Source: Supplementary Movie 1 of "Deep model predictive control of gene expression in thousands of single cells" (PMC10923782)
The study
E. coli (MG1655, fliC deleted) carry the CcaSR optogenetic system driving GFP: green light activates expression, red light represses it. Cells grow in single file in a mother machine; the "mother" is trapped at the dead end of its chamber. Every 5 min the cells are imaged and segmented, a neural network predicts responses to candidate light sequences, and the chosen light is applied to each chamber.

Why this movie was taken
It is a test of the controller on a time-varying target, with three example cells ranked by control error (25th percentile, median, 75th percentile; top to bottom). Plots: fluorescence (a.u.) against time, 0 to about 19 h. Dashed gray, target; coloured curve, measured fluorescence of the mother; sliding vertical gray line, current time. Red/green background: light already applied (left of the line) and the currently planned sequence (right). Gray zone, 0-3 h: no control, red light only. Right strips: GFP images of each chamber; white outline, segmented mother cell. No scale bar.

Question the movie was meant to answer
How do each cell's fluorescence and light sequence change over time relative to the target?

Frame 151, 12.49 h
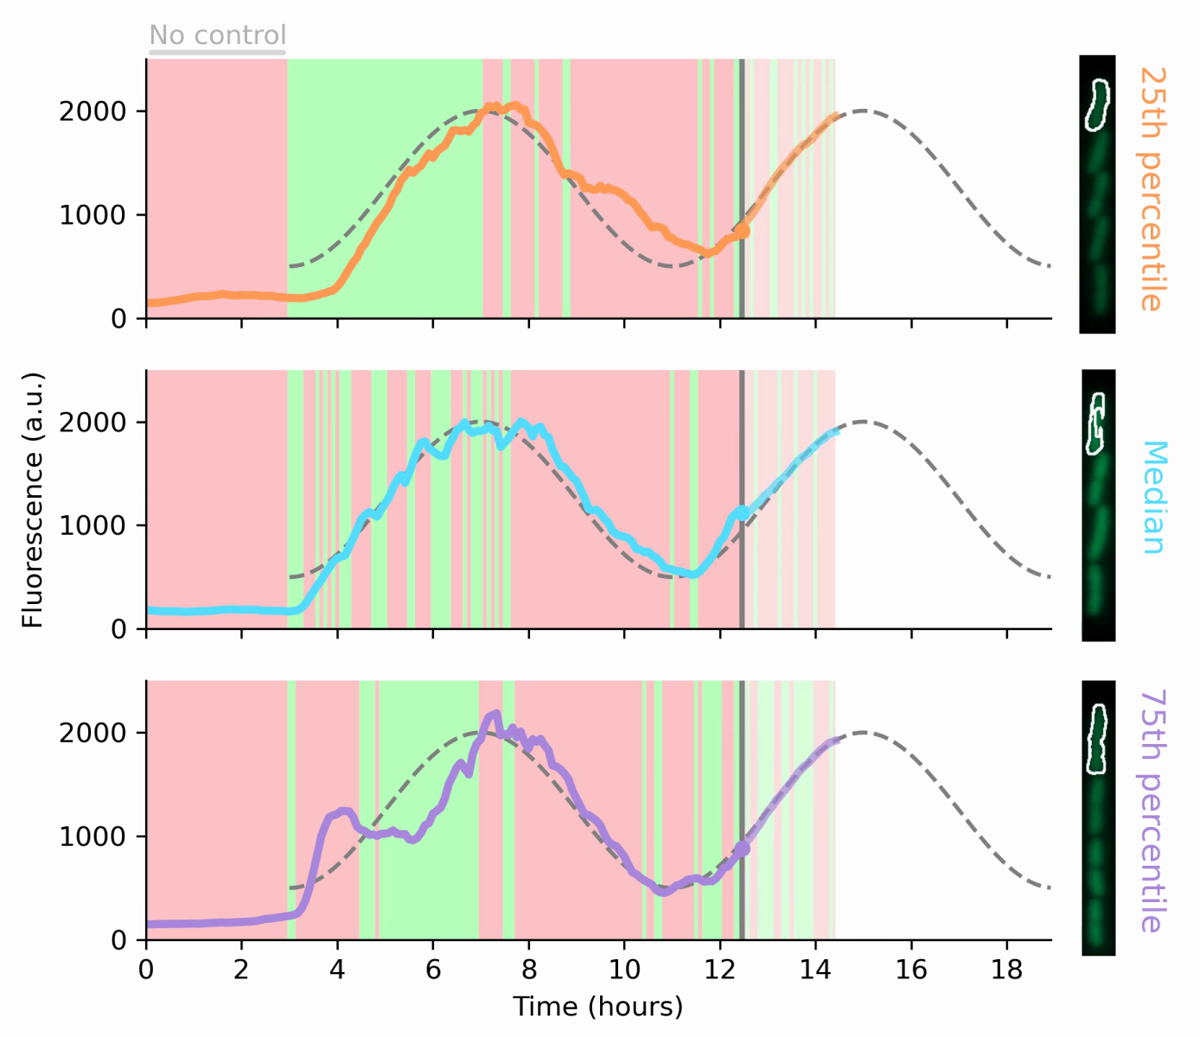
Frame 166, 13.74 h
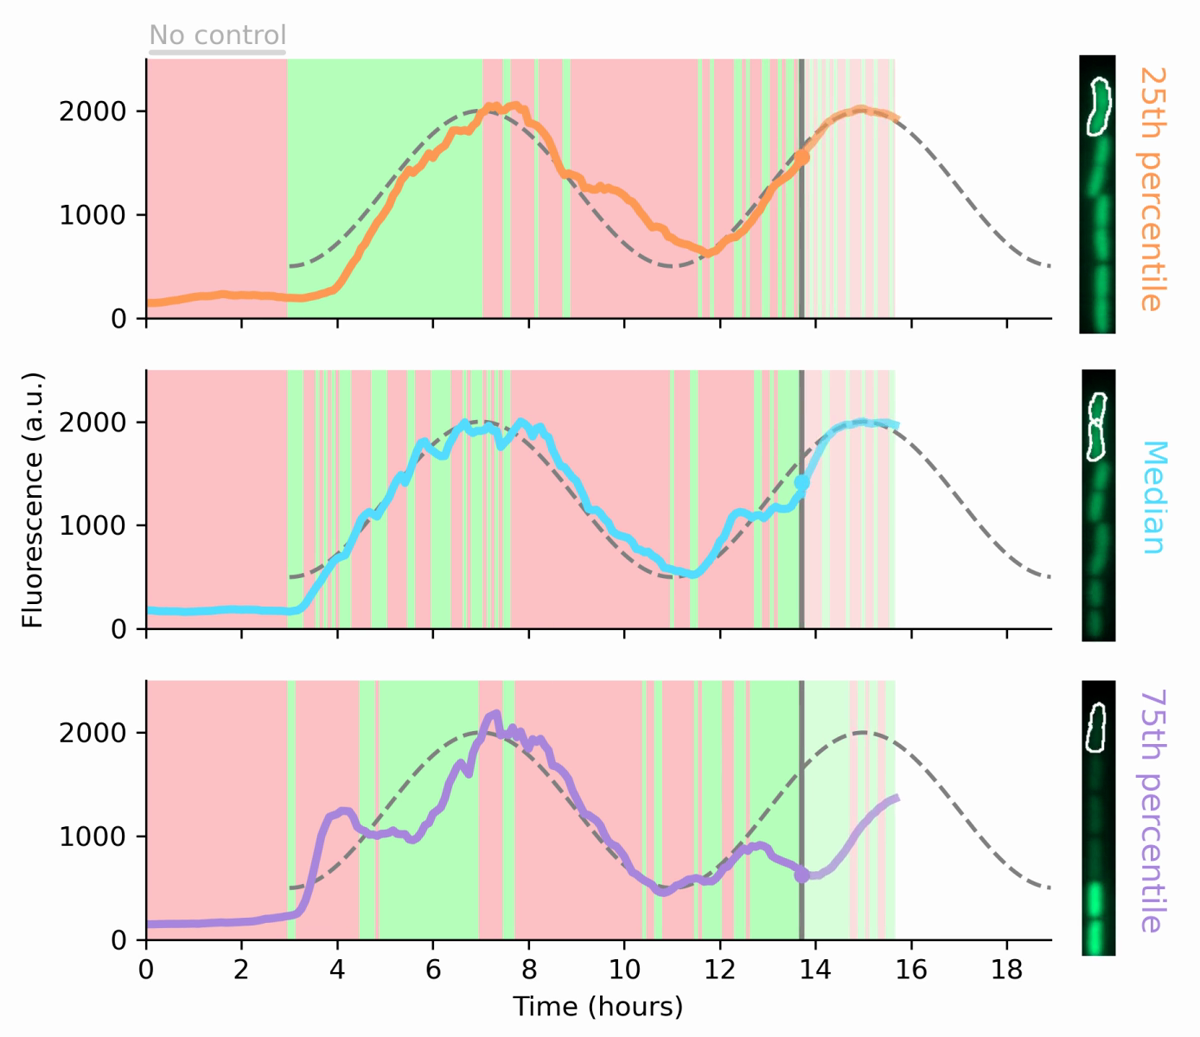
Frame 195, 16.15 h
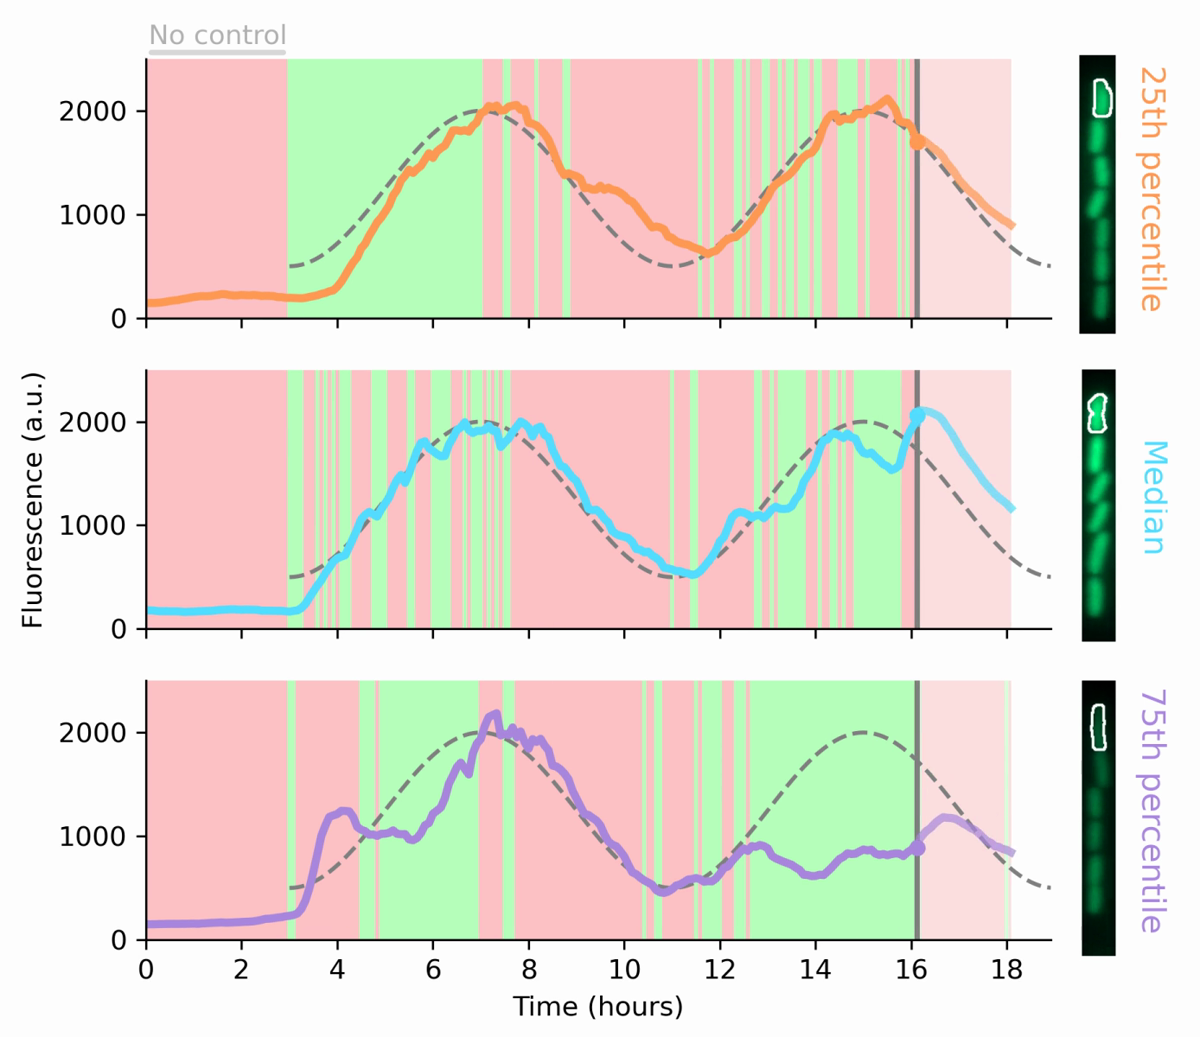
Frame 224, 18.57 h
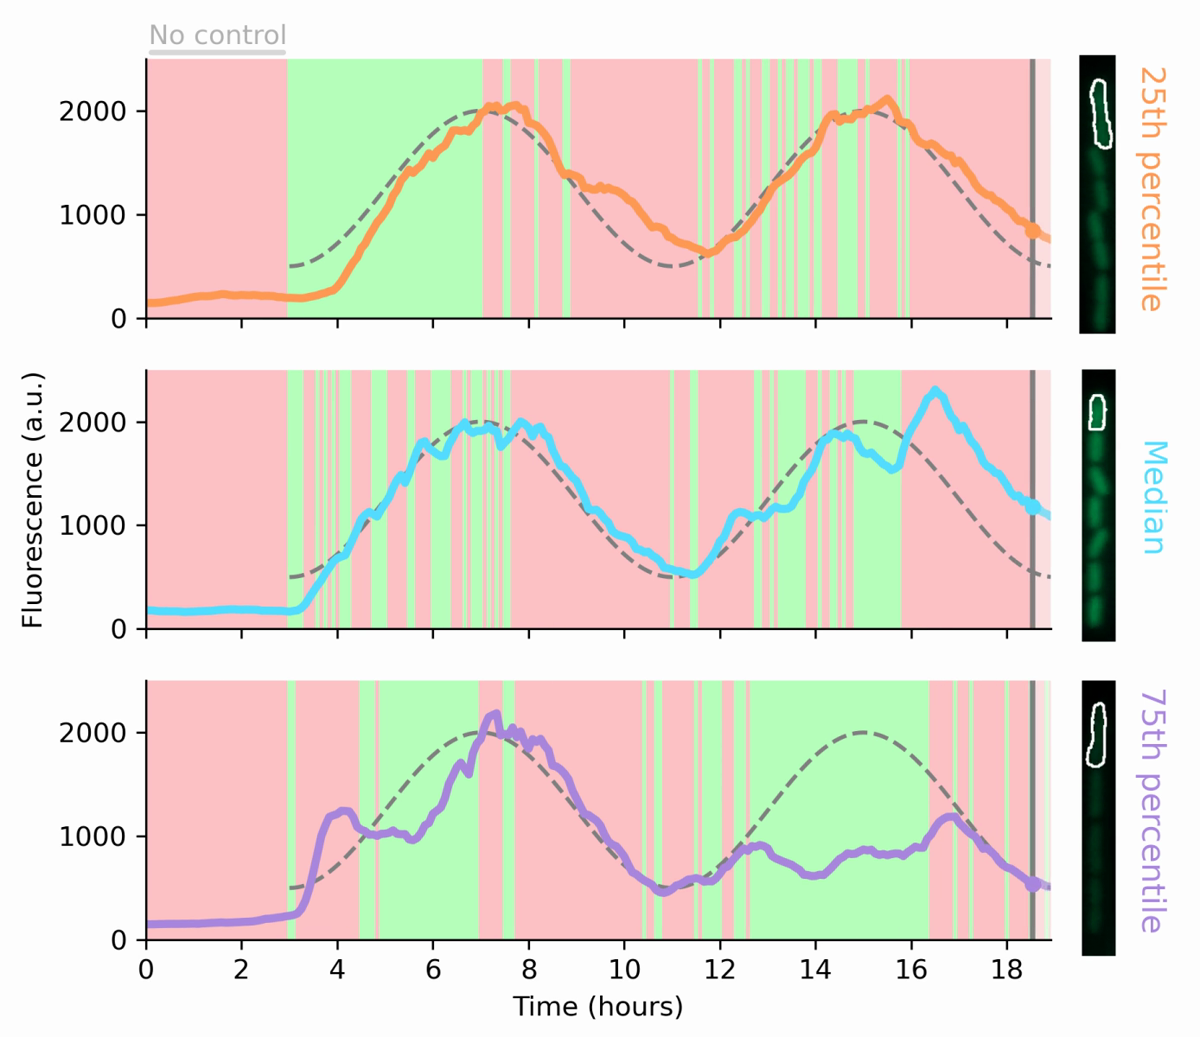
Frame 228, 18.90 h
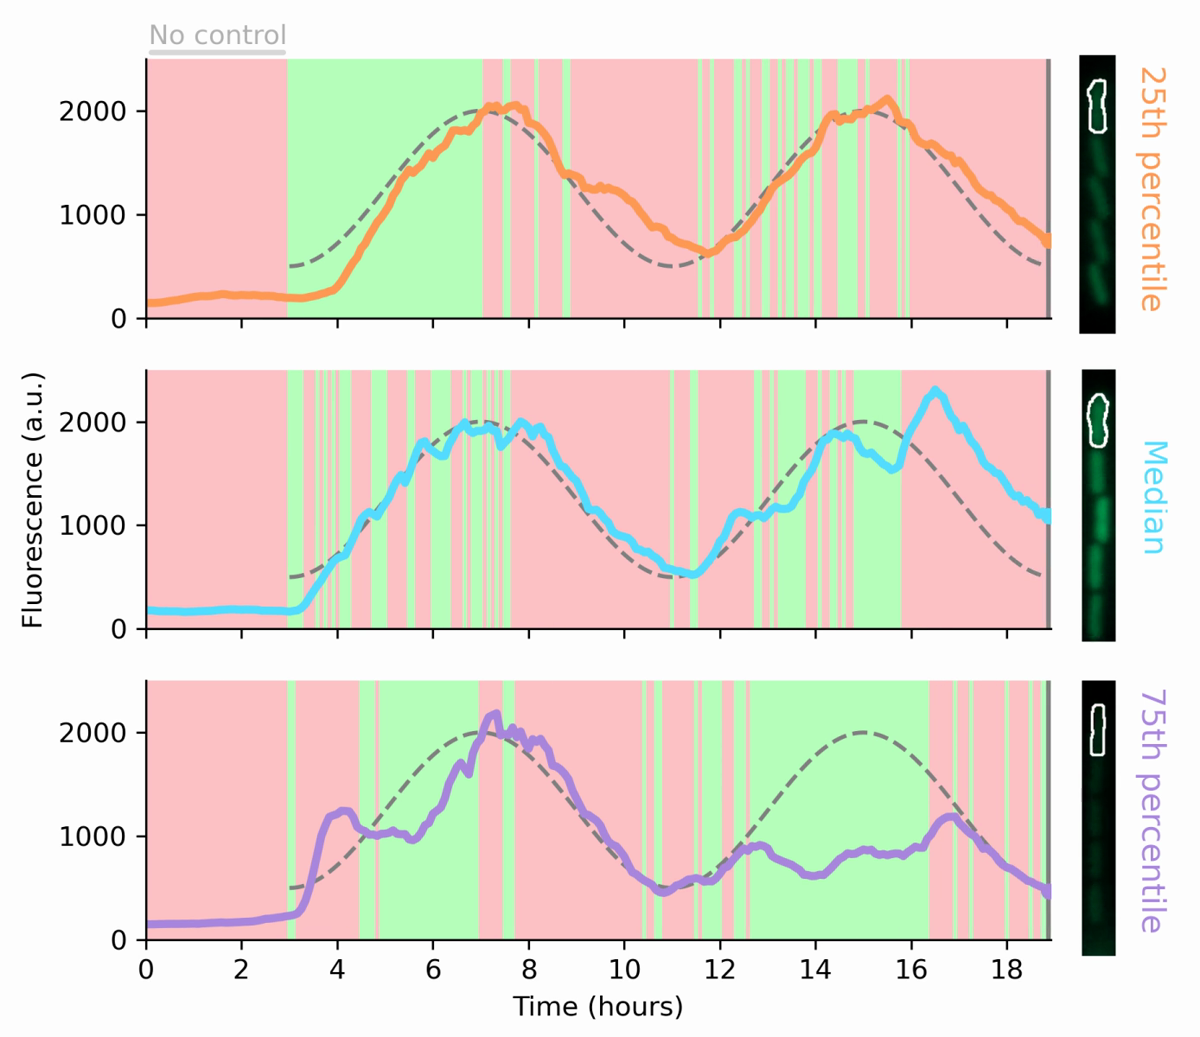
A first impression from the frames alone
A low-output state lasts for hours under green, with occasional bright escapes and partial recovery. Seen: the mother stays between about 600 and 900 a.u. from about 12.6 to 16.2 h under essentially continuous green, although the same mother passed 2100 a.u. in the first wave. Chamber-mates are mostly dim. Much brighter descendants appear near the exit around 13.5 and 16.7 h, and probably a brighter pair near 14.6 h. The mother itself reaches about 1190 a.u. by 16.8 h. Inference: this looks like a heritable, reversible state with rare exits rather than permanent loss of a circuit gene. A slow random walk in component abundance would look similar.

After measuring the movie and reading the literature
One bacterium answers green light weakly for hours
A bacterium that had switched its light-controlled gene on strongly later responded weakly to more than three hours of green light, while a few nearby cells in its chamber, one lineage of them apparently its own recent descendants, became roughly two to four times brighter, which fits a slow drift in each cell's sensitivity to light at least as well as an on-off state.

The deciding test, promoter activity in many cells under constant green without feedback, cannot be run from these movies. Neither can the light actually reaching this chamber be checked. What follows separates what is seen from what is inferred.

The observation is real. One mother received unbroken commanded green from 12.62 to 16.39 h yet stayed between about 616 and 920 a.u., after peaking near 2170 earlier. Brightness inside the outline follows the plotted curve linearly, so display scaling is not the cause. Growth-corrected production fell from 2403 to 853 a.u./h, while mean growth rose only from 1.18 to 1.30 per hour. Growth may still contribute: production was lowest when growth was fastest.

Three bright lineages appeared in her chamber. The first, apparently from a daughter born near frame 152, rose from about 1060 to 2330 while the mother fell from 900 to 640, a production gap of 6- to 8-fold. The other two gaps were about 3-fold. In the third, the apparent sister stayed lower. Ancestry was followed by cell order in two of three events and not traced in the second. All three brightened away from the dead end, which leaves some room for uneven light; dimmer cells following through the same places argue against it.

Movie 2 shows that weak waves are not peculiar to this cell. Of 2417 mothers that did well in one wave, 147 did poorly in the next and 20 went dark; of 569 that did poorly first, 310 later did well, 86 were low again and 19 were dark. Peak heights form one main hump with a broad low tail, not two humps. Cautions: per-cell light is not shown, some low cells may be dying or mis-tracked, neighbouring pixels leak, and feedback can mask two states. The correlation of deviations falls to 0.22 at 4 h but returns to 0.31 at 8 h, so I do not claim one memory time.

Slow, graded, partly inherited variation in responsiveness is my preferred reading (about 77%). 'A low state with rare exits' remains possible (about 10%) but is not required. Plasmid number, sensor level and chromophore supply are all untested causes.

The source paper plots this trace in Fig. 3C and says cells can suddenly stop responding; Fig. S3 shows sudden changes in responsiveness, and Fig. S6 low responders without clear clusters. Figs S10 and S13 were read only as captions. Chait et al. already described responsiveness varying between cells and over time. What is left is a small illustration: apparent relatives diverging in one chamber. It is a new case of a known kind.

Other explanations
1. Discrete low state with rare exits (first reader): about 10%. For: 3 abrupt bright lineages; both members of the E1 pair brighten. Against: intermediate production in the mother (about 500-1600 a.u./h), intermediate E2, broad tail in Movie 2. Not excluded, because all traces are closed loop.
2. Light dose differing from that commanded, or differing along the chamber: about 8%. For: only commanded light is shown; all 3 bright lineages arise away from the dead end; the mother's big rise after only 10 min of commanded green at 3 h could reflect stray green. Neighbour stimulation is one of the paper's model inputs. Against: cells following through the same positions are dimmer, and E3's apparent sister, next to it, stays lower.
3. Growth and dilution as the main cause: about 4%. For: lowest production coincides with fastest growth, and the paper reports that very fast growers miss high targets. Against: mean mu is 1.30 against 1.18/h, too small for a 2.8-fold production fall.
4. Permanent circuit loss: rejected for this lineage; the mother partly recovers and bright cells appear.
5. Display or segmentation artefact: rejected for the mother. E1-E3 segmentation is rougher.
6. Bright cells swept in from the trench: unlikely; E1-E3 brighten progressively between other cells while moving outward.

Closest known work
PMC5688142 (Chait et al. 2017; opened, passages only) is nearest: single-cell optogenetic control of E. coli in a mother machine, with 'cell responsiveness' that can vary between cells and in time, and feedback that reduces slow (<1/h) fluctuations. Left as new: one example of apparent mother-daughter and sister divergence under shared commanded light, plus wave-to-wave counts from Movie 2.
PMC10923782 (source; opened): plots the same mother and names sudden responsiveness changes; I saw no chamber-mate analysis.
PMC10960800 (not opened; search abstract): plasmid copy number noise in E. coli MG1655; possible mechanism, different gene.
PMC7932692 (not opened; abstract): how bacterial sister cells become different over time.
PMC10359894 (not opened; abstract): lineage memory of mar operon expression; different promoter.

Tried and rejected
Autoscaling (strip is linear with plot), dilution as sole cause (too small), fixed position effect (followers are dimmer), permanent loss, and cells from outside. Bimodality was looked for by histogram in 4144 Movie 2 mothers: no second hump apart from a small pile near zero, but with no formal test and little power under feedback. The residual autocorrelation did not fall steadily (0.22 at 4 h, 0.31 at 8 h), so a single memory time is not claimed. Not run: Movie 3 measurement, open-loop distribution, dwell times, division clustering, independent lineage tracking. All calls were used.

